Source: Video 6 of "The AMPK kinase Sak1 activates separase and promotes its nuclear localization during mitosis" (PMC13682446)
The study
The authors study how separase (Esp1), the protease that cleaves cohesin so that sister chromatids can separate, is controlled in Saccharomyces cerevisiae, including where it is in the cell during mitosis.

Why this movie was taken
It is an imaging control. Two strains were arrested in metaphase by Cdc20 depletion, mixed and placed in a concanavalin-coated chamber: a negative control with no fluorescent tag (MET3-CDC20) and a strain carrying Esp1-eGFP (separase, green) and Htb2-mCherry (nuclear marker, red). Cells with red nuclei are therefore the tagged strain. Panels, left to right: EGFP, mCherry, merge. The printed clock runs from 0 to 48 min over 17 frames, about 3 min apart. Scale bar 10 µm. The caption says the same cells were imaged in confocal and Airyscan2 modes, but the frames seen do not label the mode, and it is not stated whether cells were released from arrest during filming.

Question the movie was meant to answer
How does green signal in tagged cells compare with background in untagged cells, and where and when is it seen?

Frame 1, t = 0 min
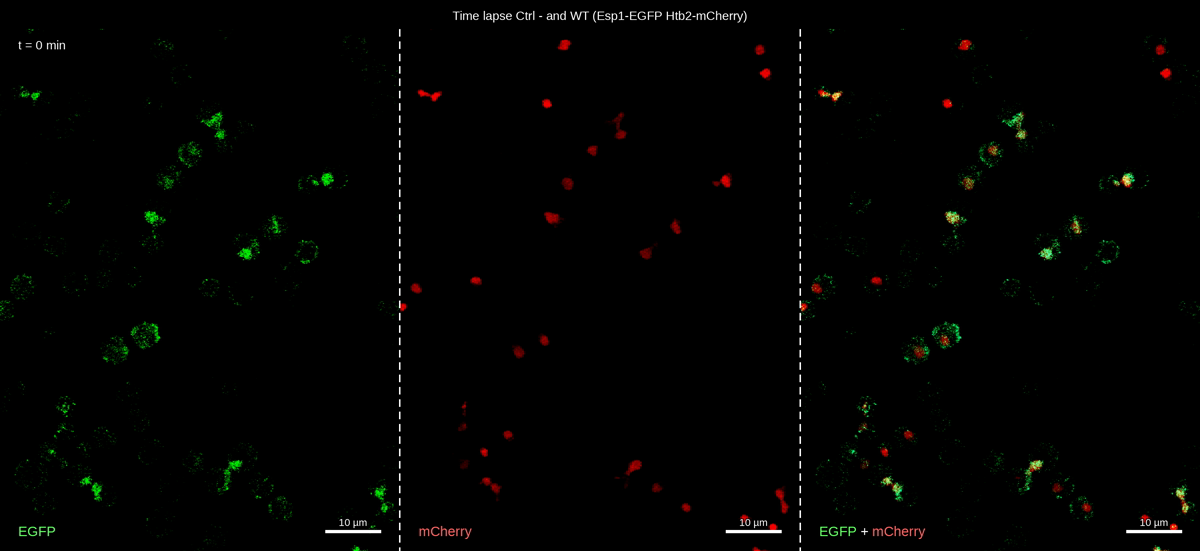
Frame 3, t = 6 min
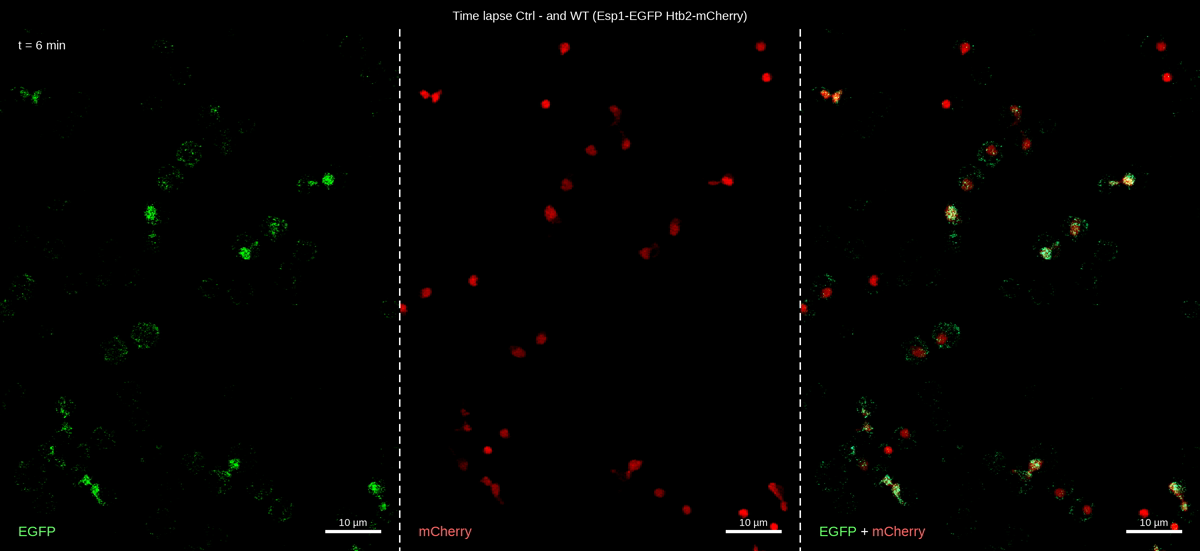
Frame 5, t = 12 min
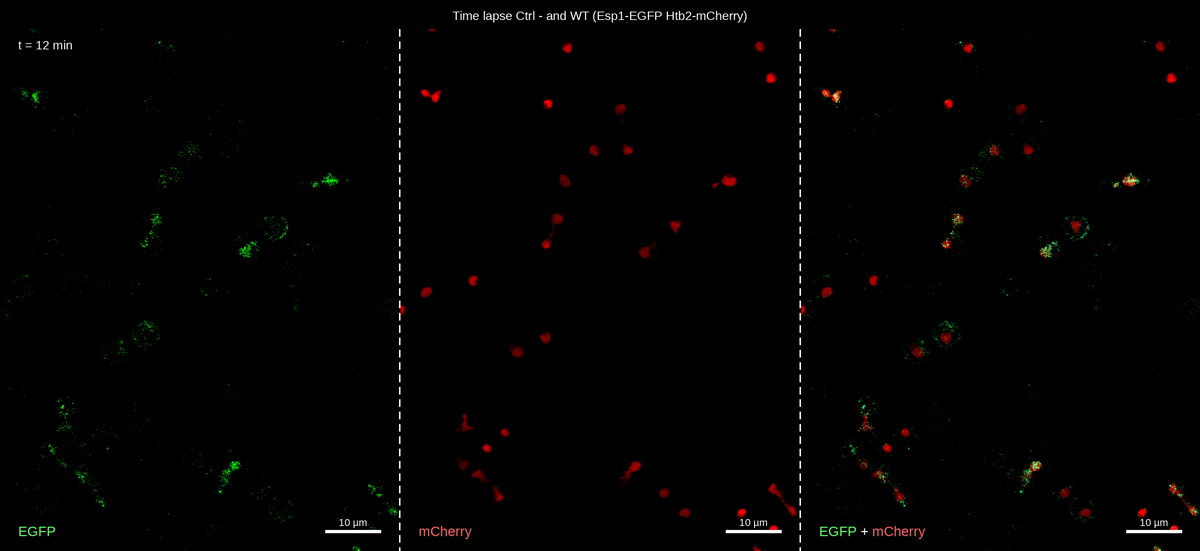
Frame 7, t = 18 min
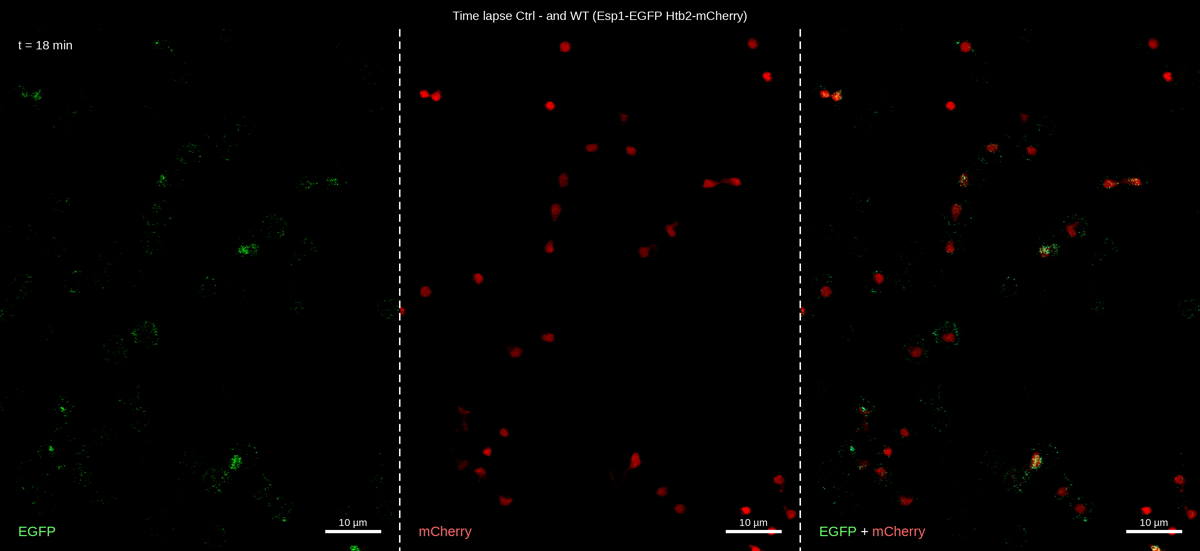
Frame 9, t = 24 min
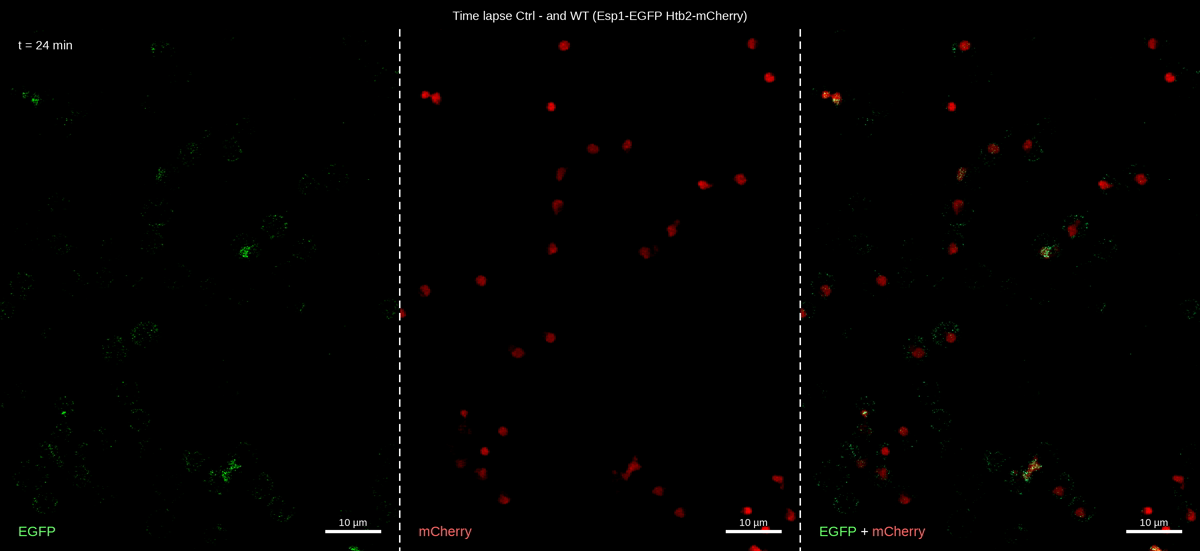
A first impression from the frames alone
One nucleus loses Esp1 while a grainy rim persists or strengthens around it, with no visible chromatin division. Seen: this nucleus carries Esp1 at 0-6 min, is nearly empty by 12 min with a clear Esp1-channel rim around it, and stays in one piece with changing projections to 48 min. Its Htb2 remains bright, so it has not simply left focus. Inference: it may show nucleus-to-cytoplasm relocation uncoupled from chromatin separation, for example securin loss with blocked spindle elongation. It could also be anaphase along the optical axis. It is the best candidate here for export rather than destruction.

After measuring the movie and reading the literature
Separase leaves one nucleus with no visible split
One yeast nucleus (1 cell) loses its separase within about 6-9 minutes while staying in one piece on screen; this looks most like ordinary late anaphase with the sister nucleus outside the imaged plane, but that sister was never seen.

The deciding tests could not be run: there is no z-stack, spindle marker, securin marker or brightfield, and no sister nucleus was seen. This concerns one cell.

Separase gathers in the yeast nucleus before anaphase and its nuclear signal falls in late anaphase, as the source paper reports for control cells. Does this nucleus lose it without dividing, and does the protein move to the cytoplasm?

The loss is real. Mean nuclear Esp1 falls 56, 22, 8.4, 4.6 from 6 to 15 min. The adjacent nucleus keeps 58% of its signal when the target keeps 11%, so bleaching is not the cause. One target body is visible in 17 of 17 frames.

The rim at 12 min is tagged-cell signal (10.1; maximum of 16 untagged cells 3.4). Its strengthening is unproven: a one-frame spike, with equal three-frame means before and after (1.03). Corrected for field-wide dimming it rises 1.5-2.1x, the highest of seven emptying cells. That counts for relocation, but focus change and heavy display clipping prevent a decision between export and destruction.

Uncoupling from division is not supported. Six of six visibly dividing pairs lose nuclear Esp1 around separation, at a similar pace. At 12 min target Htb2 (9.9k) is close to that of daughters in the three separated pairs (7.5-9.7k) and about half that of the three undivided ones (17.9-22.4k). The display seems to be a section: a daughter nucleus fades out, others appear, and Htb2 dips at 27 min (inferred). A sister above or below would then be invisible. In Video 2, 3 of 17 tracked nuclei empty as one visible body, with a faint detached spot later in one; Video 1 gave 0 of 13.

Measurements against this reading: target Htb2 was already low before loss (12.7k against 17.3-23.3k) and dropped only 22%; the neighbour is equally dim and also elongates, yet keeps Esp1, so neither Htb2 amount nor length is specific; N/C falls below 1 in one step, faster than in the dividers; and two of three Video 2 cases also lack a visible sister.

Conclusion: probably ordinary late-anaphase loss seen in a cell dividing out of plane (about 72%, inferred). True uncoupling stays possible at under 10%. The nuclear loss is in the source paper; figure images were not available, so its figures were read through legends. The original z-stack, if kept, would settle the case by showing or excluding a second Htb2 mass.

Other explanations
(a) Esp1 exit with chromatin truly undivided: about 9%. For: one body to 48 min; highest corrected rim of 7. Against: nuclear loss course like 6 of 6 dividers; Htb2 at daughter level. Untested: securin, spindle.
(b) Missegregation, both masses in one compartment (as class 3 mitoses in PMC13726689): about 7%. For: prolonged arrest. Against: no doubled Htb2.
(c) Division before filming, target already a telophase nucleus paired with the neighbour or the ring cell (306,253): about 7%. For: adjacency, daughter-like Htb2 from t=0. Against: N/C 15 at t=0; neighbour keeps Esp1 for all 17 frames.
(d) Bleaching, focus or clipping as the whole cause: about 5%. Excluded for nuclear loss by the neighbour and Htb2, but a live explanation of the rim spike (green falls threefold field-wide).
Export versus degradation is a separate question and remains undecided: raw rim does not rise; corrected rim rises in the target, but over 6 dividers the tagged-corrected ratio exceeds 1 in 2 (B 1.91, D 1.25) and the untagged-corrected one in 1 (B 1.13).

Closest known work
Nearest: PMC13682446 (source, opened): nuclear Esp1 falls in late anaphase in wild type. Same behaviour; it scores by division stage and the passages read do not mention a nucleus emptying without visible division. What is left as new: only this one-cell appearance, likely geometric.
PMC5880407 (opened, passages): securin-dependent nuclear entry; nothing on exit in passages returned.
PMC10760073 (opened, passages): worm separase relocates at anaphase onset as securin falls; meiosis with nuclear envelope breakdown.
PMC13726689 (opened, passages): yeast mitoses with skipped or single-compartment nuclear division after DNA-damage arrest; no Esp1 localisation in passages read.
PMC2193664 and PMC186323 (Jensen 2001; Agarwal & Cohen-Fix 2002): not in the open collection, not read.

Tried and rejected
Bleaching as cause of nuclear loss: rejected by the neighbour. Rim as pure autofluorescence: rejected at 12 min only. Second Htb2 mass at low threshold within 45 px: none, 0 of 17 frames; segmentation finds both daughters in 6 of 6 visible dividers, but cannot see out-of-plane ones. Nuclear elongation as a specific sign of anaphase: weakened, neighbour elongates too. Mass balance: abandoned because of clipping. Automatic neighbour counts in Videos 1-2 missed sisters beyond the window, so candidates were checked by eye.

